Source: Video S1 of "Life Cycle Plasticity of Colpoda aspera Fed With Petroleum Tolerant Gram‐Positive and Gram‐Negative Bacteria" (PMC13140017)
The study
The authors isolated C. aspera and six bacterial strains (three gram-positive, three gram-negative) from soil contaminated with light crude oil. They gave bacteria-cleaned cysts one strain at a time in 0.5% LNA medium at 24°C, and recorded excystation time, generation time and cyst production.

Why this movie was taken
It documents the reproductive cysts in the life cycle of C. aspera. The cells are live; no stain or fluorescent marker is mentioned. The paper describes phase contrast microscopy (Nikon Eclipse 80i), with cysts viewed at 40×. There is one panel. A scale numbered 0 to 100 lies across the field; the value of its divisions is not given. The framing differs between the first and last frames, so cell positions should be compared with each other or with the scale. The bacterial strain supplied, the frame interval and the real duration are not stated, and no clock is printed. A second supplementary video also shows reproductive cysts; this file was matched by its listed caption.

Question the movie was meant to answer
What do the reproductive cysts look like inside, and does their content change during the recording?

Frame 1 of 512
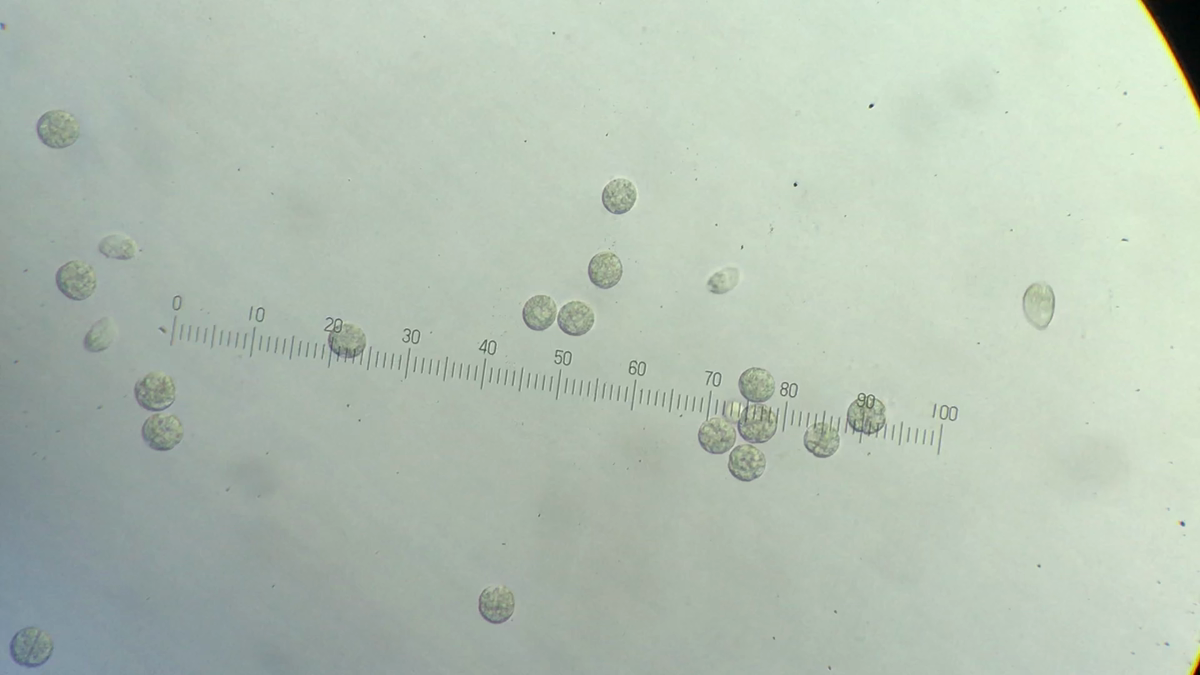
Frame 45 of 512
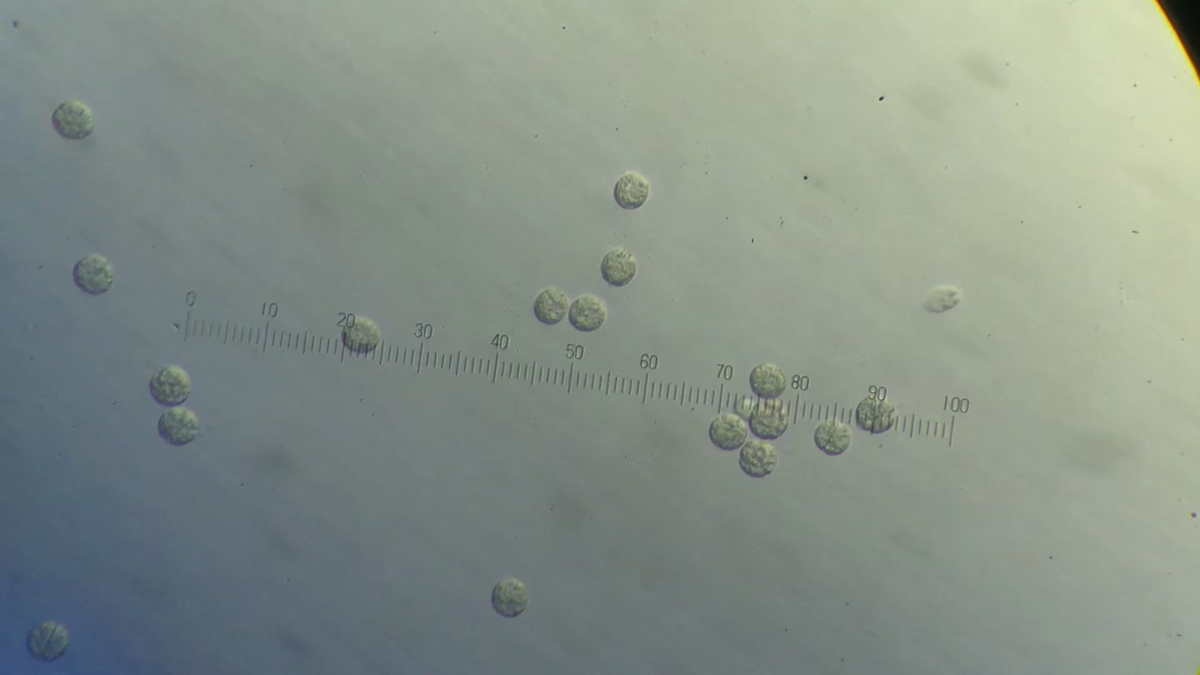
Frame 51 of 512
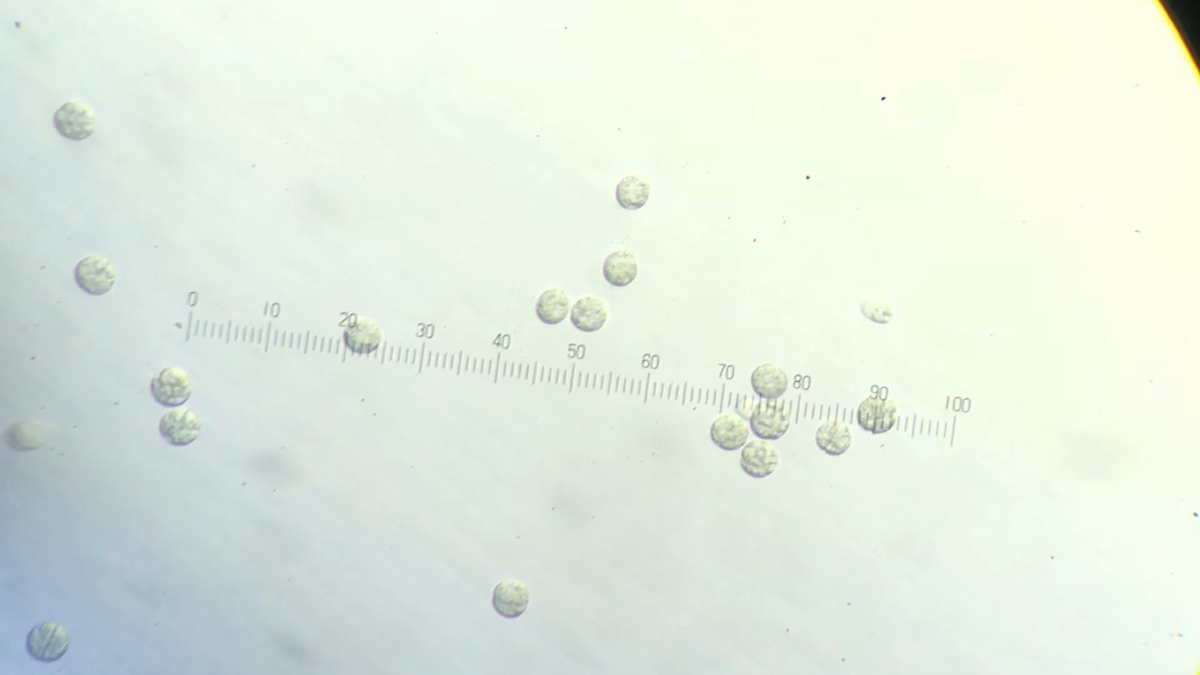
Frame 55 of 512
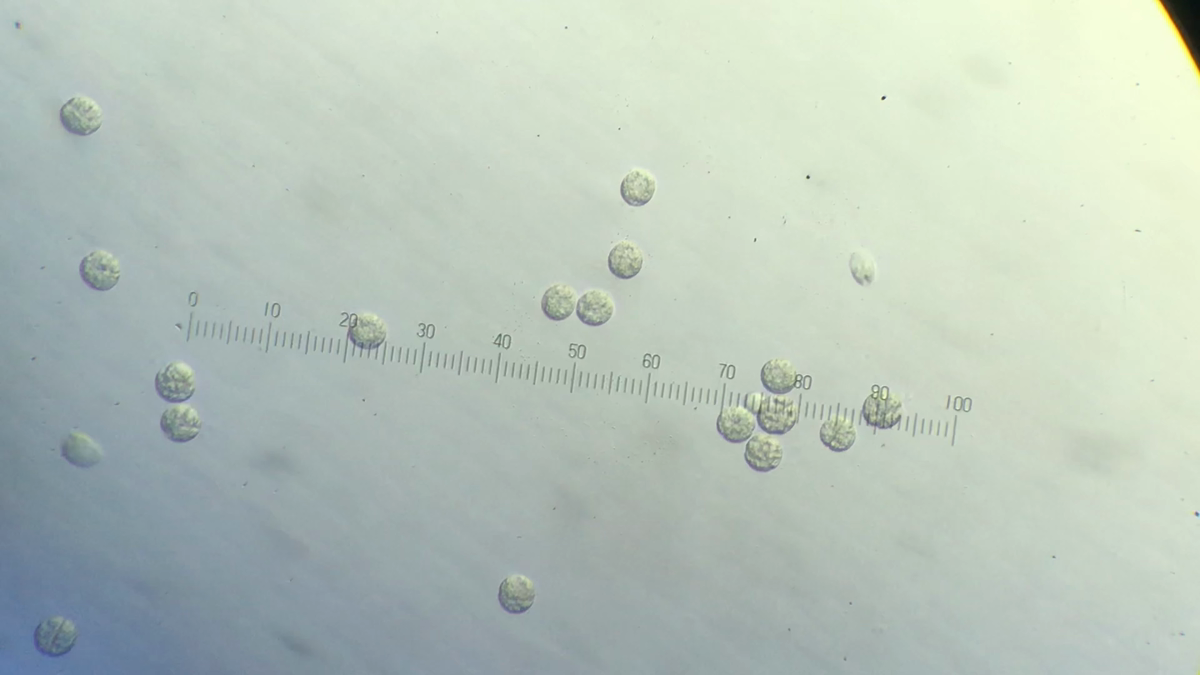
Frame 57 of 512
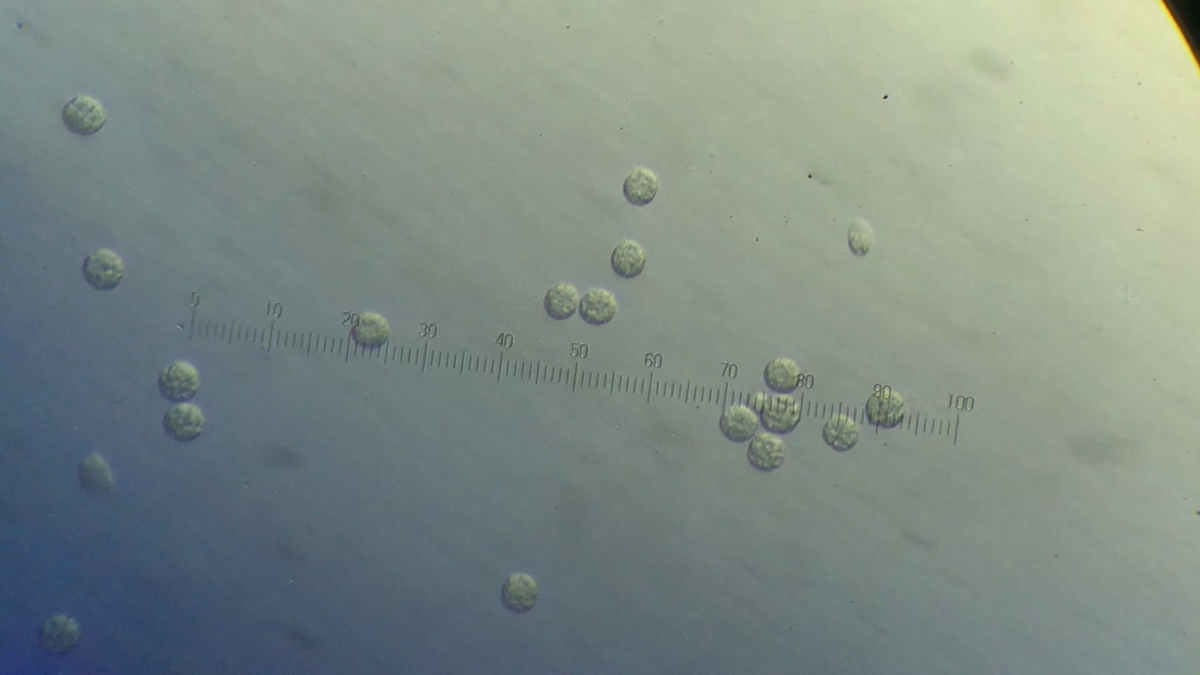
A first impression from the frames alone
Contents of closed cysts rotate for long periods, with opposite senses and independent stop, reverse and restart. Seen (frame-by-frame notes): granules turn in place in at least three cysts without a visible partition. The inner cyst turns about three times, slows, stops and slips back around frames 360–440, then restarts in its original direction. The touching-pair member keeps turning the opposite way through that pause, and its touching partner hardly turns. Drift, lighting and bulk flow cannot give opposite senses and one-cell pauses in a shared field. Inference: each cell drives itself with cilia under its own control. Opposite senses could be one fixed handedness seen from opposite poles, and gear-like coupling is unlikely because one cell pauses alone. Rotation before cytokinesis might shape the wall or keep the cell free of it, which is speculative.

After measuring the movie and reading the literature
Cells turn inside some closed Colpoda reproductive cysts
In one movie of a soil ciliate, the contents of 4 of 7 undivided-looking closed cysts turn steadily, some clockwise and some counter-clockwise, while 9 measured cysts that already show partitions do not keep turning; whether the cyst wall turns too, and what drives the motion, could not be tested.

What could not be shown comes first. I tried to learn whether the cyst wall stays still while the contents turn. Bands just outside the turning cysts do not shift, but the same test fails to follow two cysts that are visibly displaced and swing, so it decides nothing. Cilia are not resolved, and no cyst was followed to division.

What is seen is firm. With each cyst tracked and unwrapped about its centre, granules draw long slanted lines in some cysts and flat ones in others, and the fit recovered known synthetic turns. Four of seven undivided-looking cysts turn clearly, a fifth perhaps. None of nine measured partitioned cysts keeps turning, although two drift slowly and two swing once. The inner cyst turns clockwise at about 4 degrees per frame (190-340), the left member of the touching pair counter-clockwise at about 1-2 throughout, while its partner barely moves. The outer cyst turns slowly in the same sense as that pair member. Opposite senses beside still cysts rule out drift and lighting.

The best explanation is a living cell turning itself inside its cyst, most likely with cilia; both steps are inference. In the inner cyst, all depths from centre to edge turn at one rate at 195-330, as a solid ball would. In the other turning cysts, and in the inner cyst in other windows, the small central zone often disagrees. Tilted axes or noise may explain this, but internal flow is not excluded.

The claim of independent stop, reversal and restart narrows to one cyst of four. The inner cyst nearly stops turning in the image plane at about 365-445 and then resumes, while the pair member continues. The reversal depends on the method: two measures give about -0.9 degrees per frame, a third gives almost none. During the pause its pattern keeps changing far more than in still cysts, so a tipped spin axis is as good a reading as a stopped motor. Part of the sideways flow is at the level of jitter in a still neighbour. Opposite senses may be one handedness seen from opposite poles.

Video S2 does not repeat it: 0 of 2 stationary round cysts turn.

The paper shows apparently these cysts as a still in Fig. 2B without mention of movement in the passages searched; no supplement adds to this. The nearest opened paper, PMC8891572, already describes active rotation inside ciliate cysts at excystment. What remains new is a measurement in undivided-looking C. aspera reproductive cysts: a new case of a known kind, of modest interest.

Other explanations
1. The cell and its thin wall turn together, passively or because the wall is not yet free. About 0.12. The wall test failed, so this is excluded only in its passive form by long opposite turning next to still cysts.
2. Cytoplasmic streaming in a non-turning cell. About 0.1. Against: no shear in I at 195-330. For: zone disagreements in G, J, L and early I.
3. Drift, lighting, focus. Below 0.03 for the turning itself; still cysts in the same frames and opposite senses. Shading and blur do spoil frames 50-130 and 165-190.
4. Gear-like coupling of G and H. Below 0.03: H barely turns beside steadily turning G.
5. Pause of I: axis tilt with slowing about 0.5; true motor stop and reversal about 0.25; unresolved otherwise. For tilt: pattern keeps changing and a sideways flow of 0.13-0.27 px/frame appears at 365-395. Against: flow is small at 410-440, 0.09-0.14 px/frame, and H itself shows 0.10-0.16 px/frame sideways jitter at 385-395 and 335-345, so only part of that signal is above jitter. The hemisphere tilt fit was near noise (0.3-0.5 deg/frame, G up to 0.4).
6. Opposite senses as one handedness seen from opposite poles: fully allowed; not testable here.

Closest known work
Nearest: PMC8891572 (opened), review of ciliate cysts: escape is 'typically initiated by the active rotation of the cell within the cyst'. Same: a living ciliate turning inside its cyst. Differs: excystment of resting cysts, no rates. Left as new here: measured rates, opposite senses and one pause in undivided-looking reproductive cysts of C. aspera.
PMC11237667 (opened): C. steinii reproductive cysts up-regulate cilia genes; the authors infer cilia movement of progeny cells inside the wall. Same: genus and cyst type. Differs: transcripts, progeny cells, no rotation in the passages read; its Movie S1 was not viewable.
PMC4070682 (opened): C. cucullus moves inside its membrane on emergence; no rotation in the passages returned.
PMC2873486 (opened): Glauconema reproductive cysts; no rotation in the passages returned.
From memory, untested: early 20th-century Colpoda descriptions report turning inside cysts, so the act itself is probably old knowledge. These are not in the open literature searched.

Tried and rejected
First tracking script returned nothing. Track D is unreliable and N before about frame 190; N was used only after 195. The outside-band wall test failed its positive control, so my earlier claim of a still surrounding against a moving one in B is withdrawn. Shearing across zones was found in several windows. Lag-20 correlation was too low for angles in turning cysts. Sector tracking of F gave only a weak slope. Repetition in S2 not found. Frame rate unknown, so no rates per second.

